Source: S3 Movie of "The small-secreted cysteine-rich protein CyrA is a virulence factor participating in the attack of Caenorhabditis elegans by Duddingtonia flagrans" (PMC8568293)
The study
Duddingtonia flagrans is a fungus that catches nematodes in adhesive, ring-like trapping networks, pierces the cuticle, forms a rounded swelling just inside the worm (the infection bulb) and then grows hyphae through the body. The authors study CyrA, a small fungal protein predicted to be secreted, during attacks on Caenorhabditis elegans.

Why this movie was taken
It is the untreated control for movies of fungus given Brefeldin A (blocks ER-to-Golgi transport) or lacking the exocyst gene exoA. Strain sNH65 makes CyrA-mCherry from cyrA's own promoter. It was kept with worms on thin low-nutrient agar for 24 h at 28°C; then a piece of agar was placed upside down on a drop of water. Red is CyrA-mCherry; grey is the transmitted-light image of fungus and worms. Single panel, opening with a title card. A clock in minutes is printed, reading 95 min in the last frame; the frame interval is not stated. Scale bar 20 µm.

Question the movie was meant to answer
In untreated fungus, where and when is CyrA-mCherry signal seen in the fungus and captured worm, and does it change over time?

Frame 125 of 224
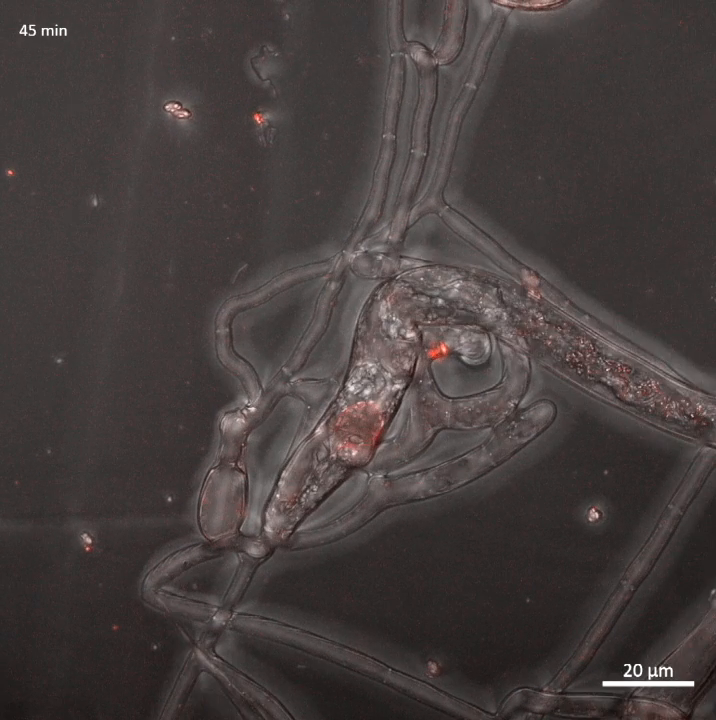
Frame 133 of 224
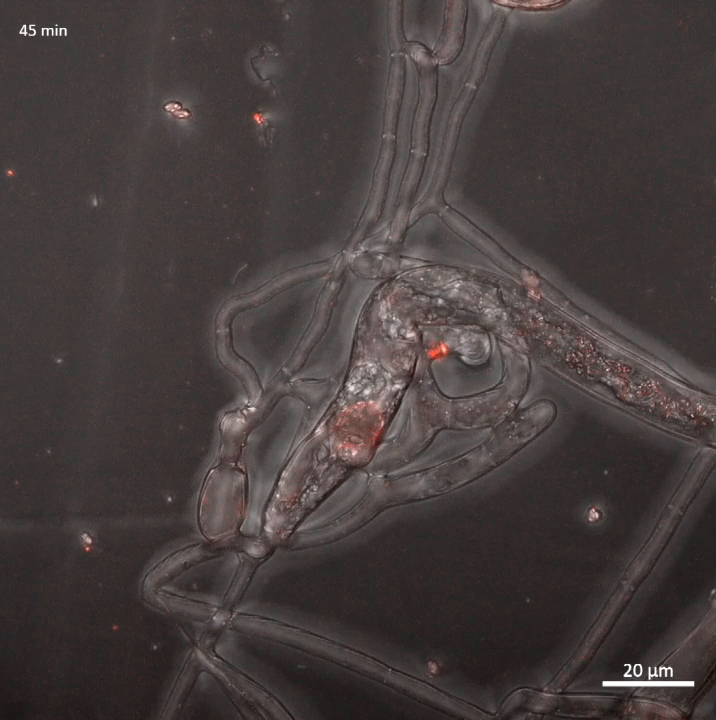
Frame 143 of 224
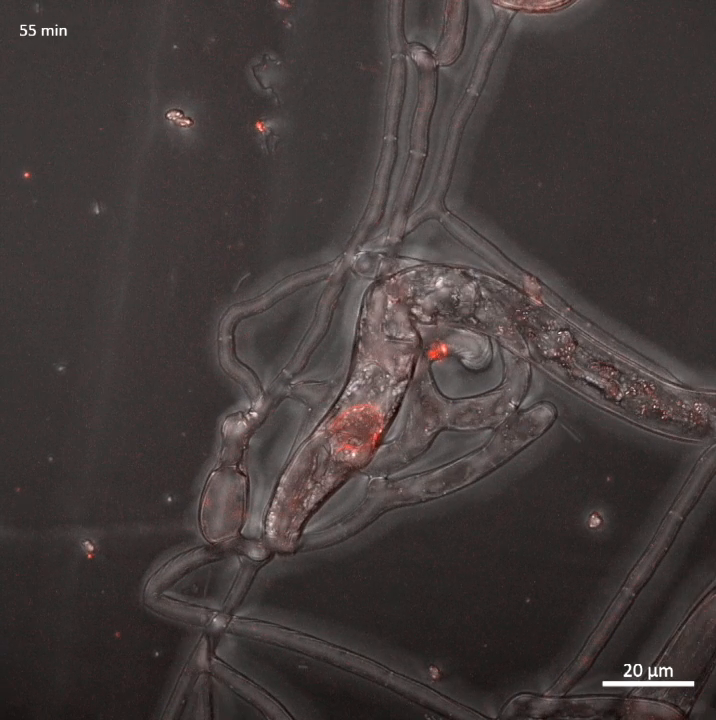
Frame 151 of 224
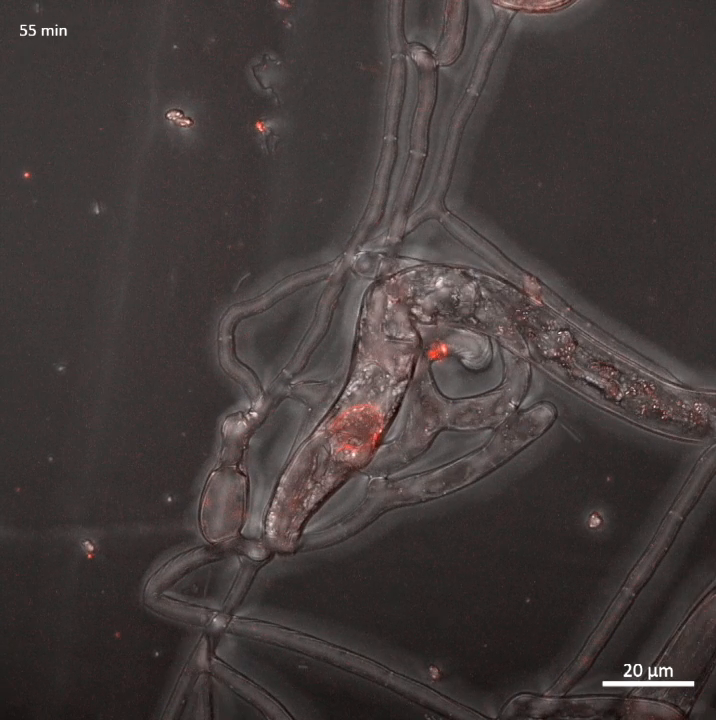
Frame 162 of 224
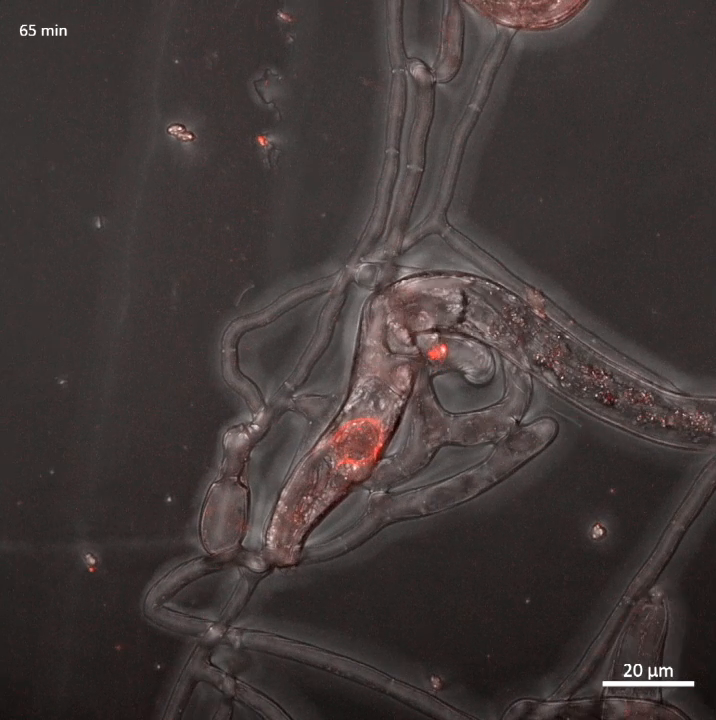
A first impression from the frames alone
Diffuse signal rises in the head first and reaches the trunk about 10 min later. Seen: an even glow rises in the head from about 50 min and in the trunk from about 55-60 min. It stops at the worm's outline, while trap cells and hyphae stay dim. It fills the body width and is not confined to gut granules. Inference: CyrA-mCherry, or its freed mCherry tag, probably leaves the bulb and spreads through body fluid or lysed tissue. Established: dying C. elegans can gain autofluorescence, so an anterior-first death wave could give the same order.

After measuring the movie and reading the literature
Trapped worm slowly fills with red signal
In one trapped worm, a smooth red signal builds up in the head around the fungus's entry bulb and then creeps down the body over about 40 minutes; it may be the fungal protein or its red tag leaking through the dying worm, but a glow from dying tissue or from fungal threads inside was not ruled out.

The decisive tests are missing: no worm attacked by an untagged strain, no hyphal marker, no test for freed mCherry. The spread is seen; its cause is not settled. It rests on 1 worm.

That worm lies with its head in a Duddingtonia flagrans trap. The infection bulb turns red at about 30-35 min. From about 45-50 min, tissue on both sides of the bulb turns evenly red, and the glow then extends round the bend and down the trunk. At 45, 70 and 95 min the nose side reads 14.5, 37.5 and 57.6 units; just past the bend 11.0, 23.5 and 37.5; trunk 75-90 µm from the bulb 17.5, 17.5 and 26.5. Fitted onsets run from about 45 min in the head to 64-69 min near 60 µm and about 75 min near 80 µm, with exceptions close to the bulb. The first reader's ten-minute delay is the start of a longer one. Background and trap cells change by only 2-6 units, well below the rise except in the far trunk. The profile ends at the worm's outline.

The best reading, about 55%, is that CyrA-mCherry or its tag leaves the bulb region and permeates the paralysed worm. The rise starts in the head, without gut granules, and trunk granules keep their contrast. In the single exocyst-mutant worm, 2 of 2 host spots beside red hyphae stay dark to 60 min, although display and geometry differ and the signal there fades.

Several results weaken it. No other movie gives a clear repeat (0 of 3): CyrA-GFP in S1 rises just past the bulbs, slowly, and the far trunk does not rise. My Brefeldin regions were misplaced, and their rises cannot be interpreted. Figs 4G and 5E show rings without a clear host glow. Death fluorescence runs front to back in C. elegans, and red also rises at death, though the described wave is blue and intestinal. A second worm and a carcass are evenly red. Red hyphae filling the body cannot be separated from host tissue.

The paper argues for secretion from the bulb but reports no such spread, and says later micrographs show no fusion protein around trophic hyphae. Fig 3A nevertheless shows an evenly red host. What remains new is the timed, graded rise in one worm: measured, with identity inferred.

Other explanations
1) Death-related autofluorescence moving front to back: about 22%. For: PMC3720247 reports an anterior-to-posterior intestinal wave and says red fluorescence also increases during death; a neighbouring worm without a visible bulb and a shrivelled carcass are evenly red (2 of 2), though both may have been infected earlier. Against: that wave is blue and intestinal and red is called much weaker; here the rise begins in the head around the bulb; PMC4931842 sees a death peak in blue, not red; S4 host spots stay dark (2 of 2).
2) CyrA-mCherry inside trophic hyphae growing through the body: about 18%. For: the cyrA promoter is active in them; in S4 the hyphae are red and the host is not. Against: smooth, full-width glow to the outline; hyphae not separable.
3) Display scaling, focus, bleaching or scatter from the bulb: about 5%. Background, debris and trap changes are small and there is no halo outside the worm; only the far-trunk rise is close to that size.

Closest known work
Nearest: PMC8568293 (opened, source): bulb accumulation, inferred secretion into the host, and a static red host in Fig 3A. Left as new: only the timed, graded head-to-trunk rise in one worm.
PMC3720247 (opened in part): front-to-back death fluorescence; same direction, but blue and intestinal; red rises at death, no red wave described in passages read.
PMC4931842 (opened in part): red autofluorescence rises with age, blue peaks at death.
PMC12377627 (opened in part): TrsA at traps and in trophic hyphae; CyrA-mCherry at the bulb used as penetration marker.
PMC11237121 (opened in part): NipA not visible inside the worm; CyrA at the bulb.
No paper tracking a tagged fungal effector through a nematode body appeared in 4 searches, a limited search.

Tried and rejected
Global registration disagreed with debris tracking and was dropped. Bulb haze and saturation tested and rejected (6, 21). Granule release tested: contrast unchanged (26). Second worm at a fixed depth from its edge: 39.5 -> 44.9 from 65 to 95 min, a small rise; most of the apparent rise is it entering the field; earlier values are clipped by the frame edge (39). S2: three of my spots rose (head 40.8 -> 56.5, trunk 23.5 -> 36.3, 'background' 45.8 -> 79.1) and one stayed near 20-24. The 'background' value shows regions were misplaced, probably on hyphae, so I do not use S2; but taken literally these rises without penetration would count against the reading, and I had no calls left to redo them. In S4, two further spots lay on red hyphae and fell (37.5 -> 19.2; 25.4 -> 13.4), and the spot labelled 'trap' was not on one; not used. Fall of signal in the S4 hyphae means bleaching could hide a small host rise. In S1 the spot left of the bulb fell 54 -> 10, then rose to 23. In withdrawn form: 'ahead of visible hyphae' and 'depends on the exocyst', neither tested.

